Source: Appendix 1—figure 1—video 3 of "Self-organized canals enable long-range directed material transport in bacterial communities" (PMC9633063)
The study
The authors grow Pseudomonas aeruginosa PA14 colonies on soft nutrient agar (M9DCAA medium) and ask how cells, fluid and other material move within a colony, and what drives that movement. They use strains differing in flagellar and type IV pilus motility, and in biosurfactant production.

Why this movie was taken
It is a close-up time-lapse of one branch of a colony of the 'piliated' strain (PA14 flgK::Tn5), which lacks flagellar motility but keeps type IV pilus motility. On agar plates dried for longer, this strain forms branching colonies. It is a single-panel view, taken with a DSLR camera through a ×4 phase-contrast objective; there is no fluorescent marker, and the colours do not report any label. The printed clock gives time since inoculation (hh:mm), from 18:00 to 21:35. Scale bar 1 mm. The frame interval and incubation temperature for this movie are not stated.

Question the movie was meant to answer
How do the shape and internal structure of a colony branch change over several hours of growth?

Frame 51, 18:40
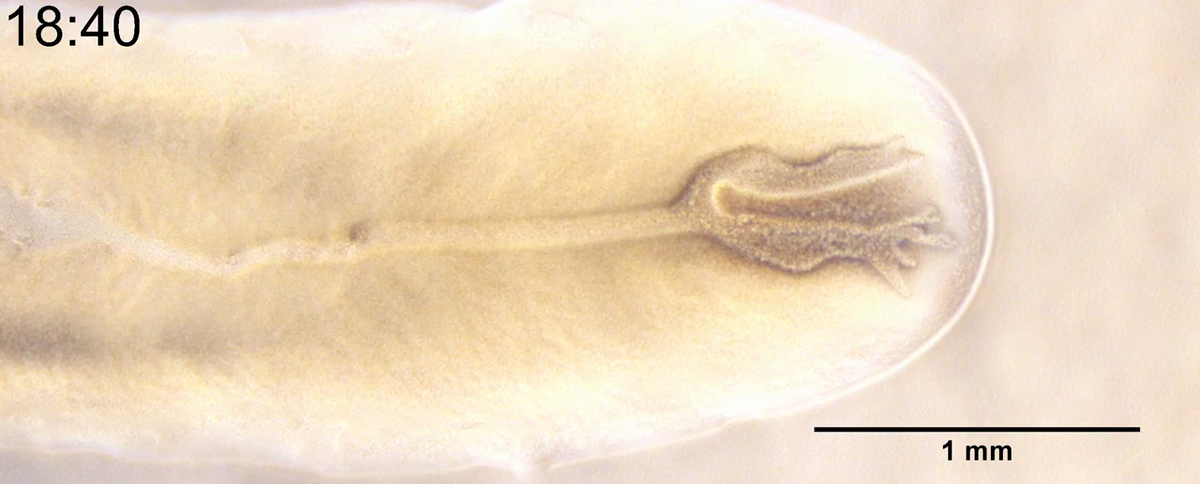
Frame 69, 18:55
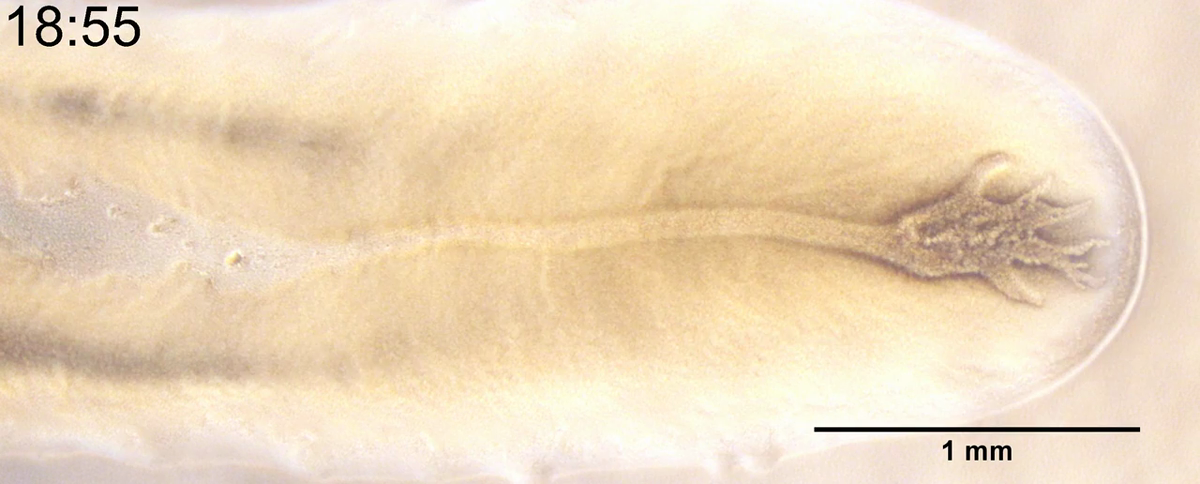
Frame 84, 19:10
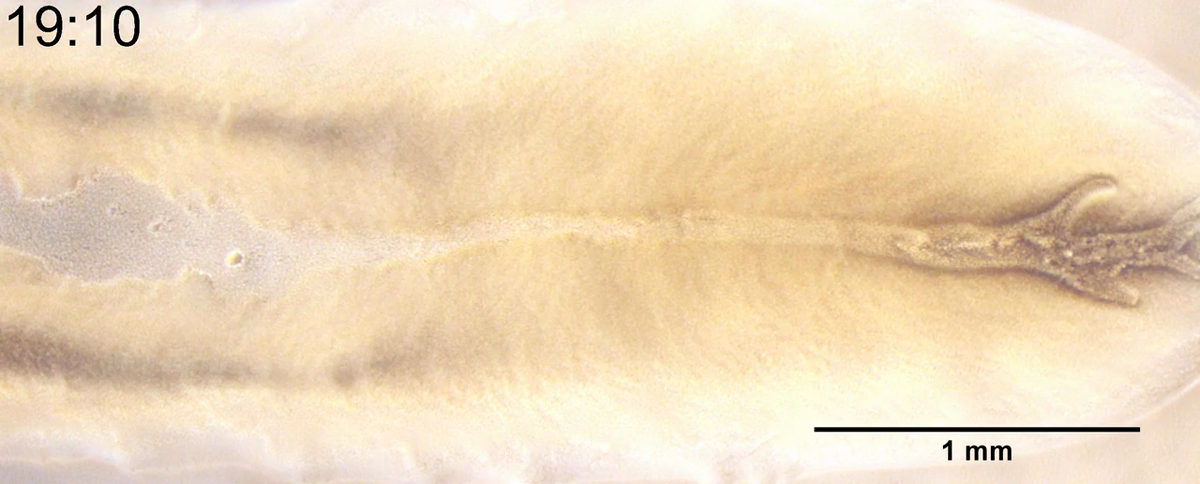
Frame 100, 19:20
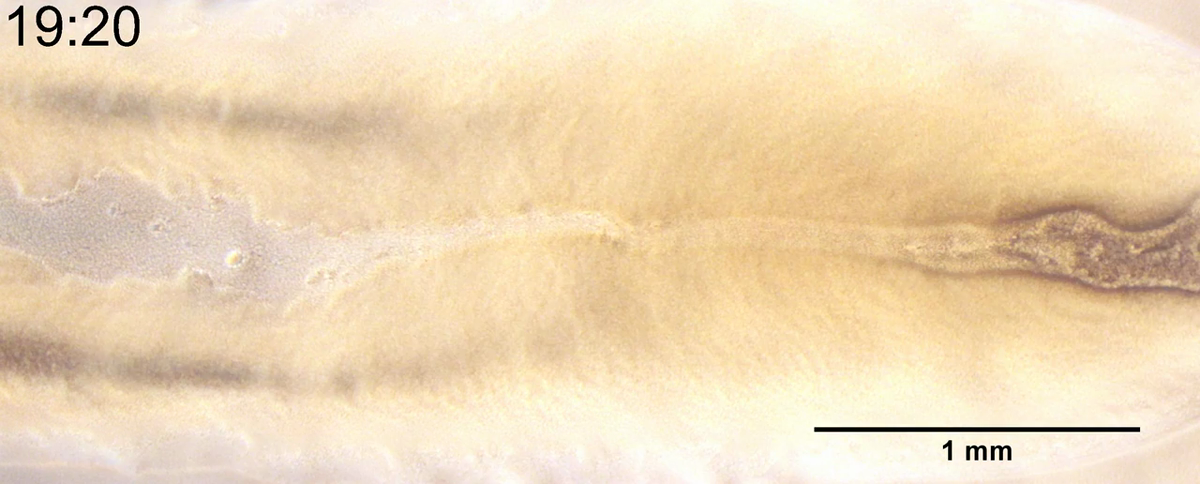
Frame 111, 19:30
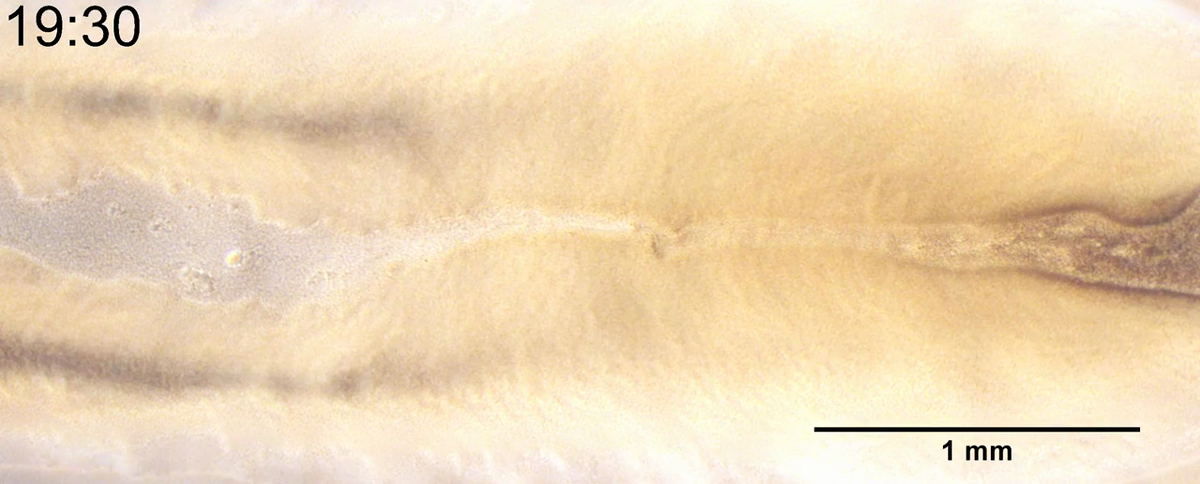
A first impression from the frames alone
Flank bands and central clearing advance together, as one maturation front behind the tip. Seen: a dark band forms in each flank, roughly midway between the centre line and the outer edge. They start at the rear around 18:25-18:40, close to when the pale zone first opens there. Their tipward ends then stay roughly level with the end of the pale zone (clearly at 18:50-19:10, 19:50 and 20:35), although individual patches brighten and fade. The notes treat the bands and the clearing as separate. Inference: a single change in the branch's cross-section, such as the centre thinning while ridges or troughs form on either side, may sweep tipward behind the spreading front. Alternatively, the bands could be secondary lateral fluid paths. If real, every position along the branch would pass through a fixed sequence: fingered front, narrow tract, then cleared centre with paired bands.

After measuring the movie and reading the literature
Colony branch splits into two shoulders behind tip
In one filmed bacterial colony branch, a dark line appears in each flank and drifts outward at roughly the time the middle clears at the same place, most simply because one central hump is becoming two shoulders, though height was not measured.

Two decisive tests are missing: height over time, and a second branch timed the same way. Neither could be done with these movies, so everything below concerns one branch.

The branch grows rightward behind a dark fingered fan. A narrow pale tract, the young canal, follows; further back it opens into a grey floor, with a dark line in each flank. The first reader proposed that lines and floor advance together.

At coarse scale they do. The movie holds 44 real exposures, 5 min apart, without relevant drift. At 38 of 38 sampled, non-independent positions, the clearing arrived near the bands, on average 15.7 min after them (SD 6.6) at the most sensitive threshold. The edge ran at 2.8 mm/h, clearing and bands at 0.65-0.83 mm/h; the clearing's delay behind the edge grew from 70 to 130 min. So the match is more than a fixed delay behind the edge.

Fine-scale coupling is not supported. Only 8 of 24 detrended correlations exceed 0.3 and 12 are negative; the order of events changes with threshold. The darkest part of the upper band stops near 1.6 mm while the clearing goes on past 3 mm. Two processes on similar clocks therefore remain possible.

What favours one change of shape is movement across the branch. Midline shading divides and the two lines move apart in 8 of 8 fits, nearly as mirror images, at 47-125 um/h. Crests of two shoulders would do this as a hump sinks along its centre. A branch in Video 2 with only a narrow, retracting canal shows one dark plateau, no separate pair. The paper's one confocal section has a trough between thick shoulders, although the bands start nearer the midline than its shoulders. The texture difference fits but is inflated by darkness itself. That dark means level is inference.

Lateral fluid paths are less likely: vesicles kept to the central canal in Figure 5A, and an S. aureus patch persisted in a dark flank zone. Slow flow and dense cells are not excluded. Flicker along the bands is unexplained.

The bands are printed in Appendix 1-figure 1C and Figure 5A, and Figure 5A has them beside a narrow tract, so full clearing is not required. Passages read do not discuss them; Figures 2 and 4 were not opened. The trough between thick flanks is known. What may be added is its timed, symmetric formation in one branch. Height-resolved time-lapse of several branches would decide it.

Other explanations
B. Bands and clearing are separate ageing processes on a similar clock, about 15%. For: weak detrended and step correlations, unequal segment speeds, strong-contrast upper band falling up to 1.69 mm behind. Against: same-place scatter of about 7 min and near mirror-image drift.
C. Dense, pigmented or differentiated cells, not slope, about 10%. For: brown colour, granules. Against: lines move smoothly out from the midline; the whole plateau is dark in Video 2. Thick crest and dense cells may coexist.
A. Secondary lateral fluid paths, about 8%. For: long, continuous, flickering, dark like the canal-tip fan. Against: injected vesicles in Figure 5A moved along the central canal, with only a faint reddish tint in the flanks; the S. aureus patch in the dark flank zone of Figure 5-video 2, labelled by the authors as not meeting canal flow, was still there at 2 h. Slow flow is untested.
D. Imaging artefact, about 2%: drift 0.1 px, one exposure glitch at 20:10.

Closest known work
Nearest: PMC9633063 (source, opened). Same: this colony, the trough between thick flanks, canal widening by flushing, bands visible in two figures. Left as new: timing of the flank bands, their symmetric outward drift from the midline, and a front about 3 times slower than the edge, in one branch. PMC12568390 (opened by passages): M. smegmatis protrusions with a fluid central channel; similar layout, different mechanism, no splitting front in those passages. PMC10327653 (opened by passages): P. aeruginosa tendril and surfactant edges advance in lockstep; outer edges only. PMC10540860 (opened by passages): swarm review with height differences between surfactant zone and cell layer; no two-shoulder sequence in those passages. PMC6491038: listing only, thin-film theory, not checked.

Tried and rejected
Frame-wise fronts: the edge tracker locked onto background and the lower lane failed after 20:25, giving spurious negative correlations (-0.56 to -0.68 in level); replaced by per-position arrival times. Tight step-by-step coupling: tested, not supported. Twin crests in Figure 1-video 2: about 60 um per pixel, unresolved. Counting minima in Video 2: confounded by canal and granules, so its lack of paired bands rests on images alone. Diagonal rows of dark patches in the lower band: change every exposure, so travel cannot be told from flicker. One literature search returned nothing relevant.

